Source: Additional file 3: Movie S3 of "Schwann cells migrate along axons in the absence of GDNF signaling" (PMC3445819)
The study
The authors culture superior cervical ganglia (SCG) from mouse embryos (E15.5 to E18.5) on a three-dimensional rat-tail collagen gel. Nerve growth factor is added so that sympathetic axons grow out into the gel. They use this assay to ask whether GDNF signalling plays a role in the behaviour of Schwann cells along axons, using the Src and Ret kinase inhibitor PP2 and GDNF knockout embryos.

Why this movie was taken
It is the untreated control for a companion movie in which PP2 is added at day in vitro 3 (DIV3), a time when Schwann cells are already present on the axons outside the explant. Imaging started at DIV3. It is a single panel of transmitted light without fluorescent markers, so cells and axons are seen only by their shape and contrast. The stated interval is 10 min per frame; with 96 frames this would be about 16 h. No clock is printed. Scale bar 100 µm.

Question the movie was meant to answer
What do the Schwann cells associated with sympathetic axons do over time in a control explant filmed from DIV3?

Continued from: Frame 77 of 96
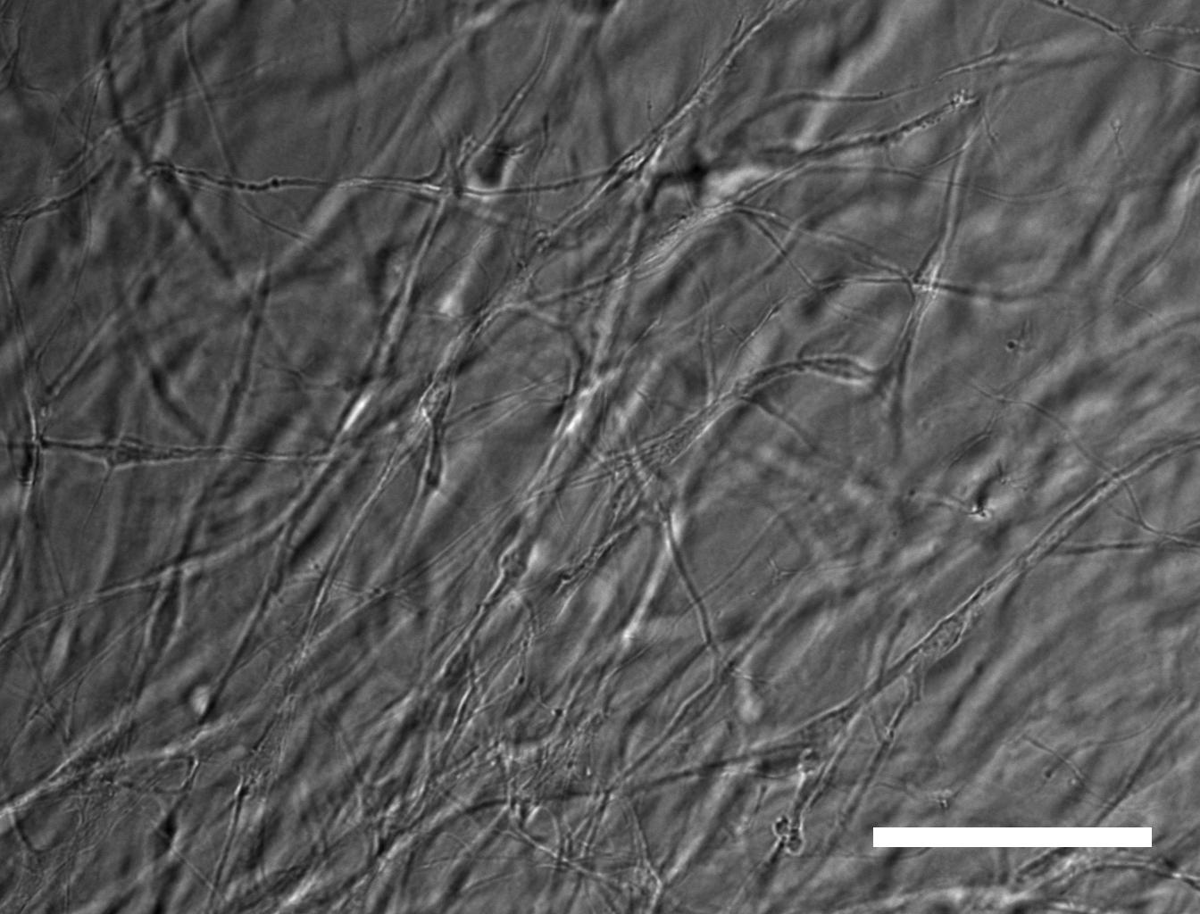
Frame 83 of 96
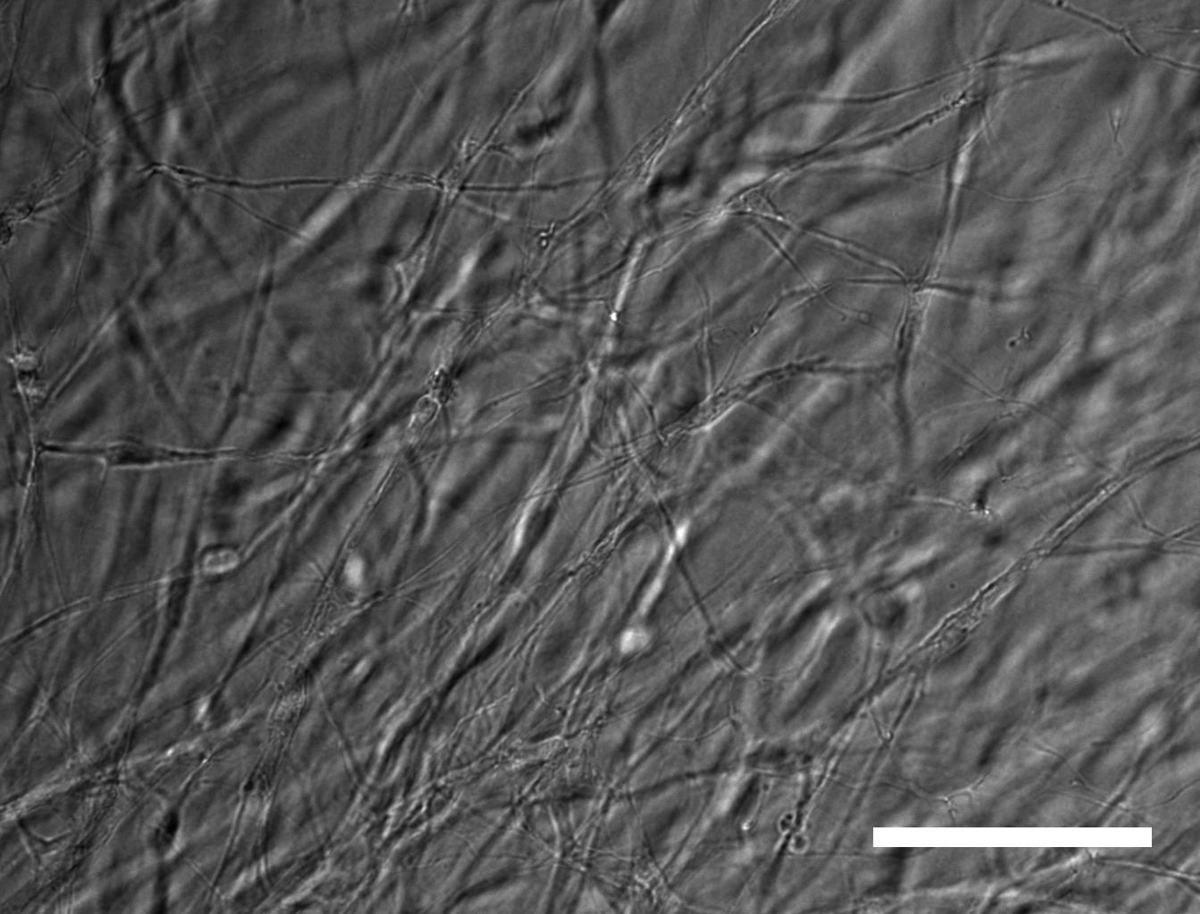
The axon-associated population enters another wave of division. At the upper fork, a flared, probable Schwann cell becomes a sphere, then two adjoining bodies ten minutes later, and has re-spread by the next frame: rapid cortical rounding, cleavage and renewed adhesion. At the proximal left edge, another sphere appears paired within ten minutes. Left of center, a granular cell becomes two adjoining rounded bodies, one smooth and one still rough. This could revive the mitotic reading I had weakened, though it may be the second spindle that divided, and blebbing remains possible until both re-spread.

Migration continues alongside. The spindle on the vertical distal bundle advances about 40 µm in an hour, and the arched-fibre cell reaches that bundle, briefly forms a triangle at the junction, then aligns along it. Cells therefore switch tracks where axons meet. On the upper distal bundle, a granular cell compacts while moving outward, then flattens at a fork. The small lower distal pair remains rounded, still favouring a dying cell.

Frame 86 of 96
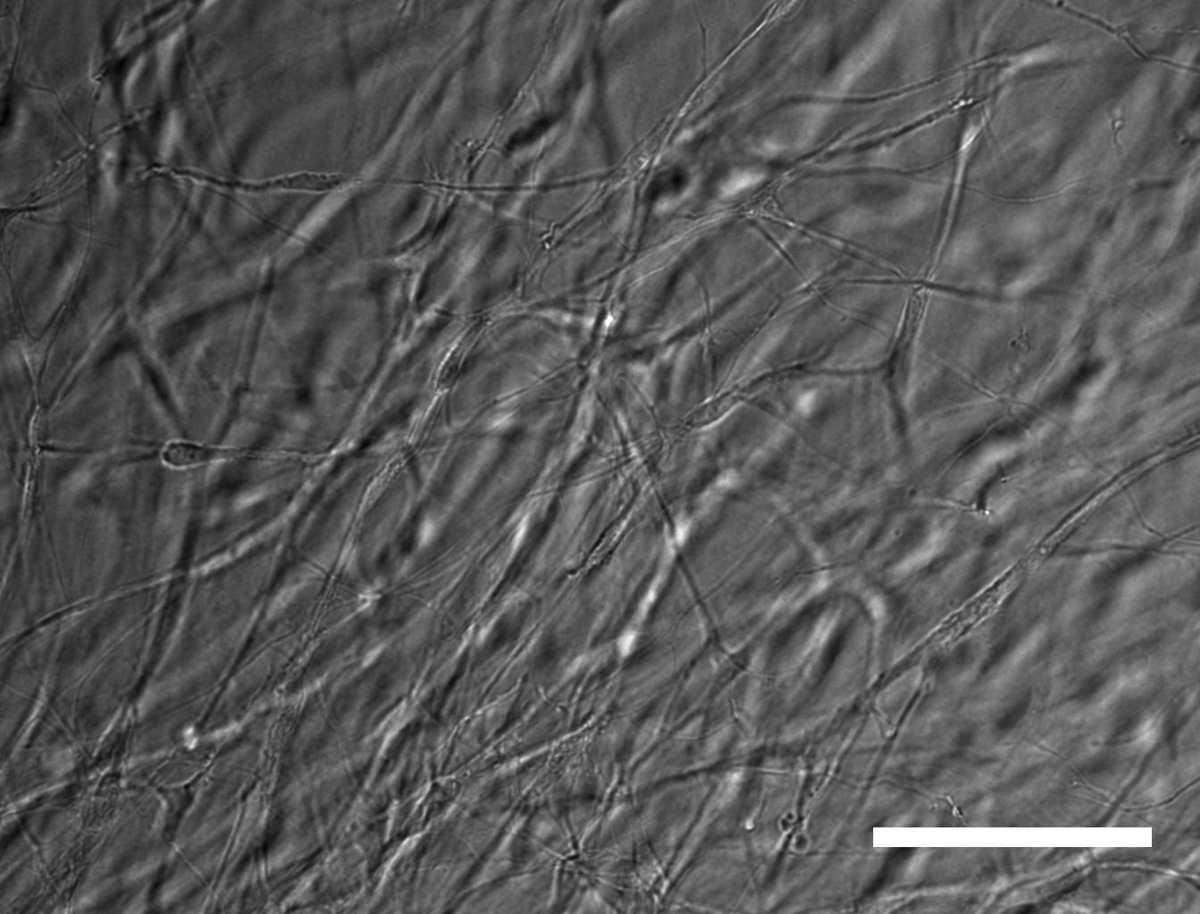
Sister cells finish dividing, re-spread within 10–20 minutes and move apart on the axons they share. Left of center, the rough and smooth bodies elongate end to end, then become separate spindles whose centers are about 45 µm apart after 30 minutes, one further out and one nearer the ganglion. This settles the doubt in my last note in favour of division over blebbing. Restored adhesion and oppositely polarized protrusions probably drive the separation, so division spreads probable Schwann cells along a track as well as adding to them. The left-edge pair seems to do the same. A probable daughter of the upper-fork division leaves along the crosswise horizontal fibre, shifting at least 30 µm toward the proximal side within 30 minutes.

Nearer the ganglion, another rounded cell separates into two bodies about 12 µm apart within ten minutes and loses that form in the next ten, without debris. A second, out of focus below the central branch point, looks briefly paired but keeps one bright compact body, so its cleavage is unproven. On the horizontal left fibre, a spindle compacts into a smooth oval and shifts nearly 20 µm along it, consistent with migration or early mitotic rounding. The small lower distal pair remains rounded, unlike these daughters, still favouring a dying cell.

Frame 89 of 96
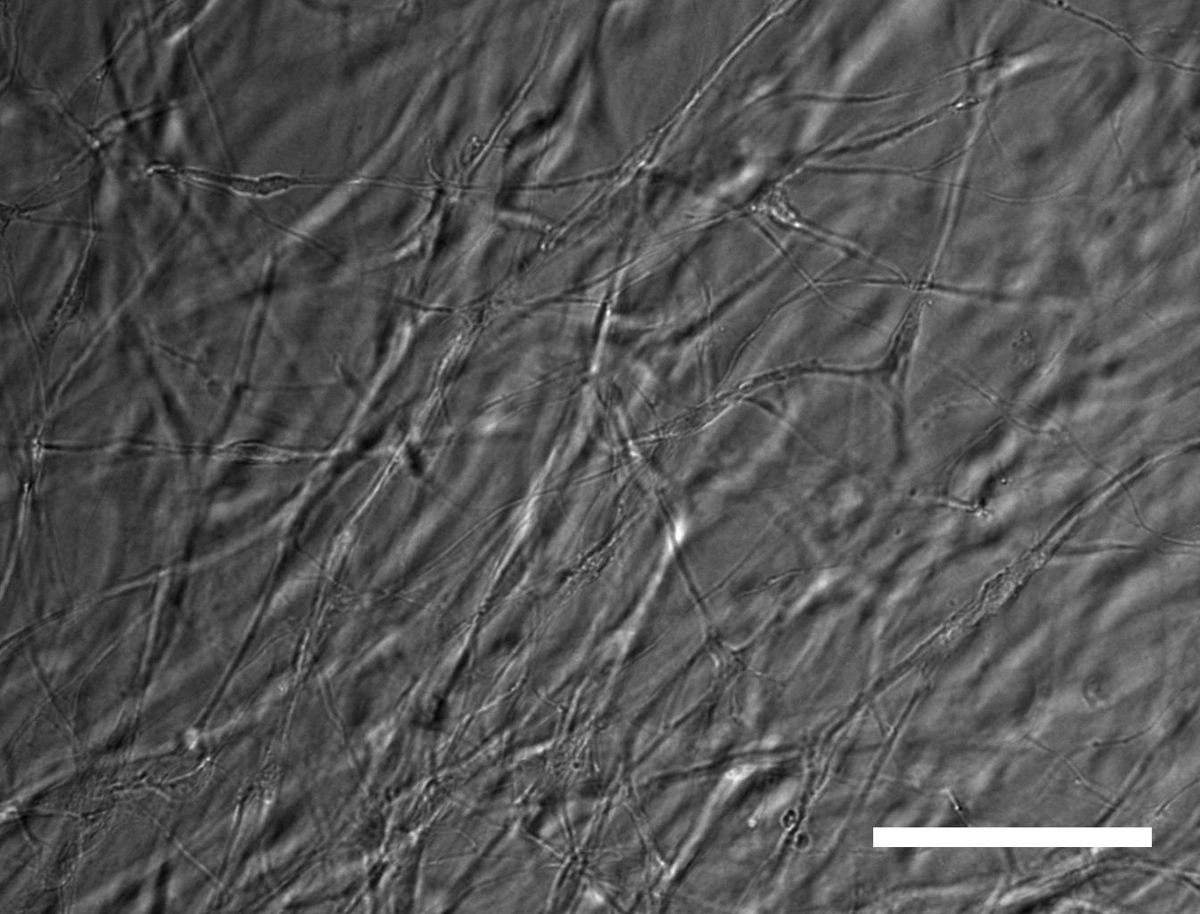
Migration dominates this interval, and I see no clear new cleavage. The smooth oval cell on the horizontal left fibre lengthens into a slim spindle and slides about 25–30 µm outward in 30 minutes, so its compaction belonged to a migration cycle, and mitotic rounding now looks unlikely. The right-hand follower, almost stationary for over an hour, gathers its granular body toward the front and gains roughly 15 µm within 20 minutes, then pauses, again without its bundle moving. Rear actomyosin contraction after renewed front adhesion probably drives both advances.

Forks shape the cells that occupy them. At the upper distal fork, a flat, probable Schwann cell thickens into a granular triangle, and another widens where the arched fibre meets the vertical bundle; each probably adheres to several axons before committing to one. On the upper horizontal fibre, a spindle instead compacts roughly 10 µm inward, so movement is still not strictly outward. The small lower distal pair stays rounded, with neither fragmentation nor re-spreading.

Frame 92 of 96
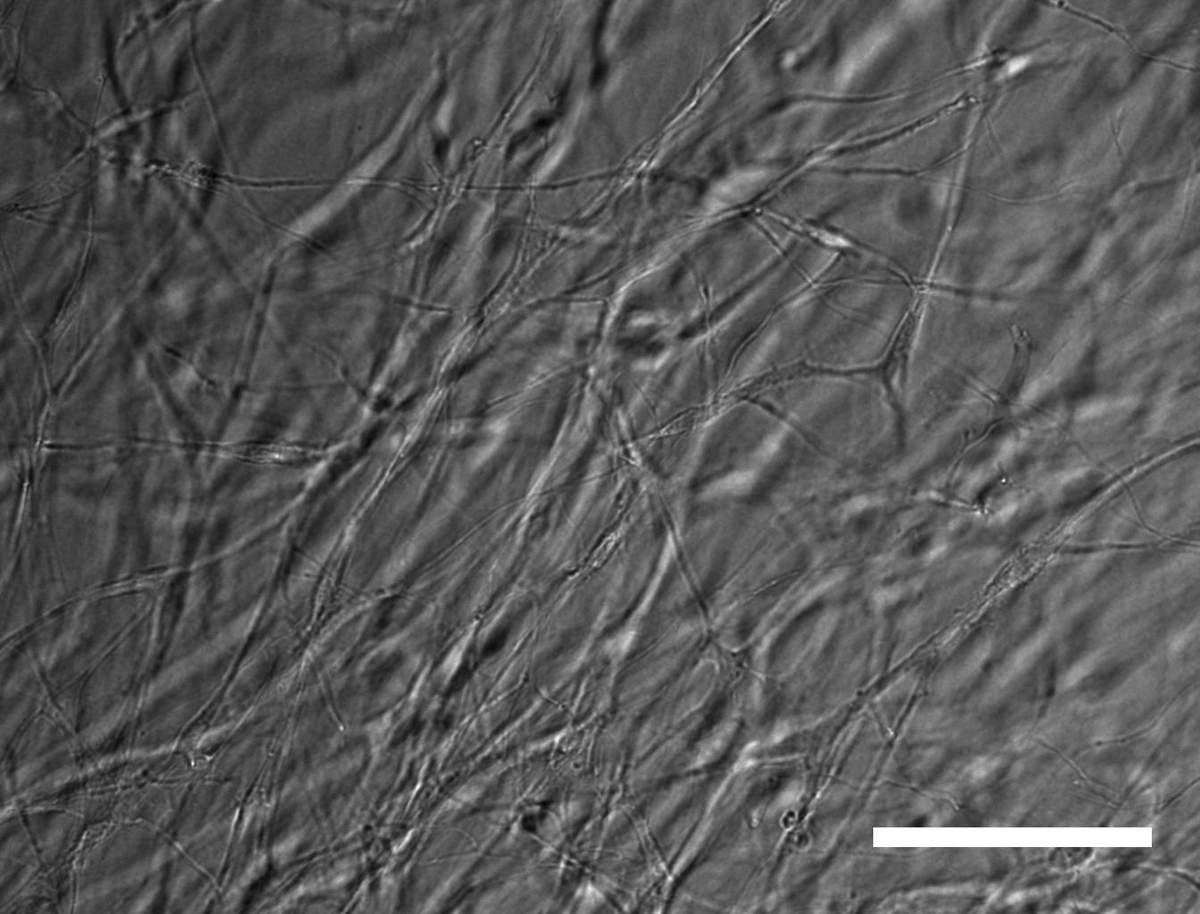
Probable Schwann cells resolve forks into single tracks and keep moving in both directions. The triangular cell at the upper distal fork commits to the side branch: within ten minutes it stretches along it, then compacts into a smooth spindle some 15–20 µm further out and holds there. This supports the idea that adhesion to several axons is provisional, with traction on one track and release of the others setting the route.

On the upper horizontal fibre, the inward movement I noted continues, as the spindle slides roughly 25 µm toward the proximal crossing and becomes granular. The horizontal left cell and the right-hand follower each gain only about 10 µm outward, while the cell at the arched-fibre junction stays flared.

An out-of-focus body near the central axons draws into a compact, possibly lobed form. It may be rounding for mitosis, but defocus prevents calling a cleavage. The small lower distal pair stays rounded.

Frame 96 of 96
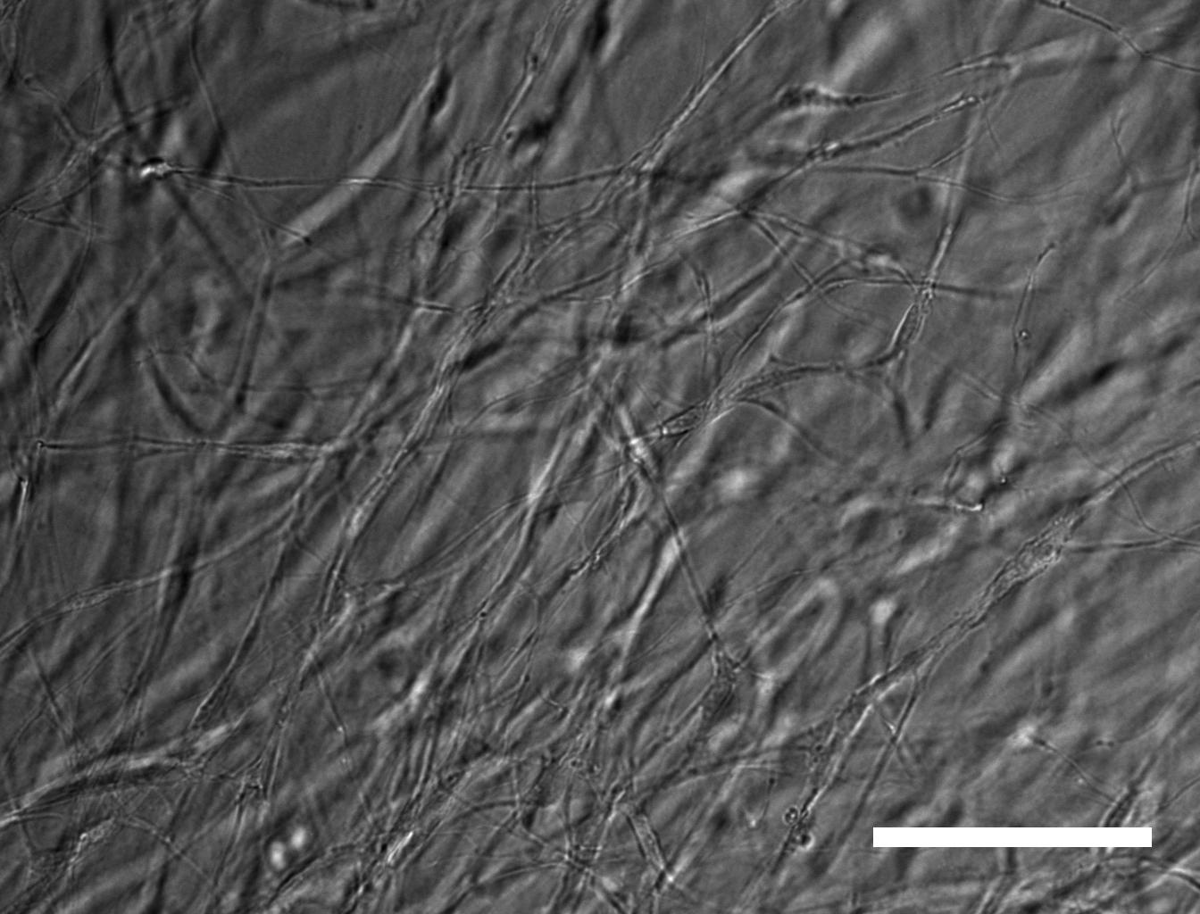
The axon-associated population ends the film still dividing and moving, so the untreated baseline shows no obvious decline over about 16 h. Close to the lower-left ganglion side, an out-of-focus, probable Schwann cell becomes a bright body, then two adjoining spheres in the last ten minutes, probably a fresh cleavage. A little further out, another sphere pairs within ten minutes, then loses that form in the next ten without debris, fitting re-spreading. The lobed central body flattens without a resolved cleavage, so its mitosis stays unproven.

The side-branch spindle slides a further 20 µm outward, and the flared arched-fibre cell narrows along the vertical bundle, again choosing one track. The upper horizontal cell instead compacts about 10 µm further inward; if it is the upper-fork daughter, it has covered some 100 µm toward the proximal side in a little over two hours, the longest sustained run in the film. The right-hand follower gains only some 10 µm. The small lower distal pair stays rounded.

In this control, then, probable Schwann cells spread by bursts of migration, mostly outward but reversible, plus repeated division on a largely persistent axon scaffold. That is the behaviour against which PP2 can be judged.

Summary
Sympathetic axons, sustained by nerve growth factor, form a largely persistent scaffold in the collagen, and probable Schwann cells use it as tracks. From the start they switch between compact and spindle shapes. A central cell rounds, cleaves and re-spreads without leaving its axons at about 1.5–2 h, and one probable daughter soon slides some 30 µm along a fibre. By 3.7 h a distal cell has glided about 35 µm outward in 80 minutes, while another cell breaks into granules in a way that fits apoptosis, though re-spreading is possible. At 5–6 h cells on several tracks surge outward by 30–45 µm, then pause; cycles of front adhesion and rear actomyosin contraction probably drive this. Further probable divisions recur throughout, at about 3–5, 7, 9.5–12 and 13.5–14 h, and two more near the end at 15.7–15.8 h. Some cells move inward or switch tracks at forks. Fine processes also remodel. Migration and division both continue to the last frame, so the untreated culture shows no obvious decline over about 16 h.

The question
Partly answered. In this control, probable Schwann cells stay on axons and remain active for about 16 h. They migrate in bursts, mostly away from the presumed ganglion but sometimes back (outward: frames 15–23, 29–38, 45–49; inward: 83–96). They also round, cleave and re-spread on the axons, repeatedly from start to end (frames 9–14, 17–30, 38–45, 56–67, 81–86, 94–96). Loss is rarer and less certain: one cell breaks into granules (19–23) and a small rounded pair never re-spreads (65–96). A beaded cell at 37–45 more probably flattens again. The movie does not prove the cells' identity, since fibroblasts cannot be excluded by shape, but in earlier work with this type of explant the migrating cells stained for the Schwann cell marker S100 (PMC3241675). Focus changes prevent full counts or lineages. One control explant says nothing about GDNF or Src-family signalling; that requires the PP2 and knockout comparisons. Other work does make the question reasonable: GDNF-induced Schwann cell migration can run through NCAM and the Src-family kinase Fyn, without Ret (PMC7529620).

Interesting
1. Daughters separate soon after cleavage. One pair had centers about 45 µm apart within 30 minutes (frames 83–86), an out-of-focus pair was about 20 µm apart ten minutes after it appeared (58–59), and a probable daughter ran some 100 µm along a crosswise fibre in a little over two hours (82–96). Division could therefore help disperse cells as well as add to them. In related explants, however, blocking division with aphidicolin reduced migration distance only modestly (PMC3241675), so the contribution may be small. Labelling nuclei and Schwann cells (H2B reporter, Sox10) and tracking sisters, with and without a division block, would test it.

2. Cells at forks flare across several axons, then narrow onto one (frames 86–96). Adhesion or axonal cues may set the choice. The shape sequence is moderately certain, the mechanism a guess. Labelled axons and actin, with local neuregulin or GDNF or adhesion blockade on one branch, would test it.

3. Two cells on one bundle move independently: the leader surges while the follower pauses for long periods (frames 45–62). This suggests cell-intrinsic motility cycles, or local differences in the axons. The uncoupling is fairly certain, its cause unknown. Adhesion and myosin reporters, plus photoablation of the leader, could separate intrinsic timing from effects between neighbours.

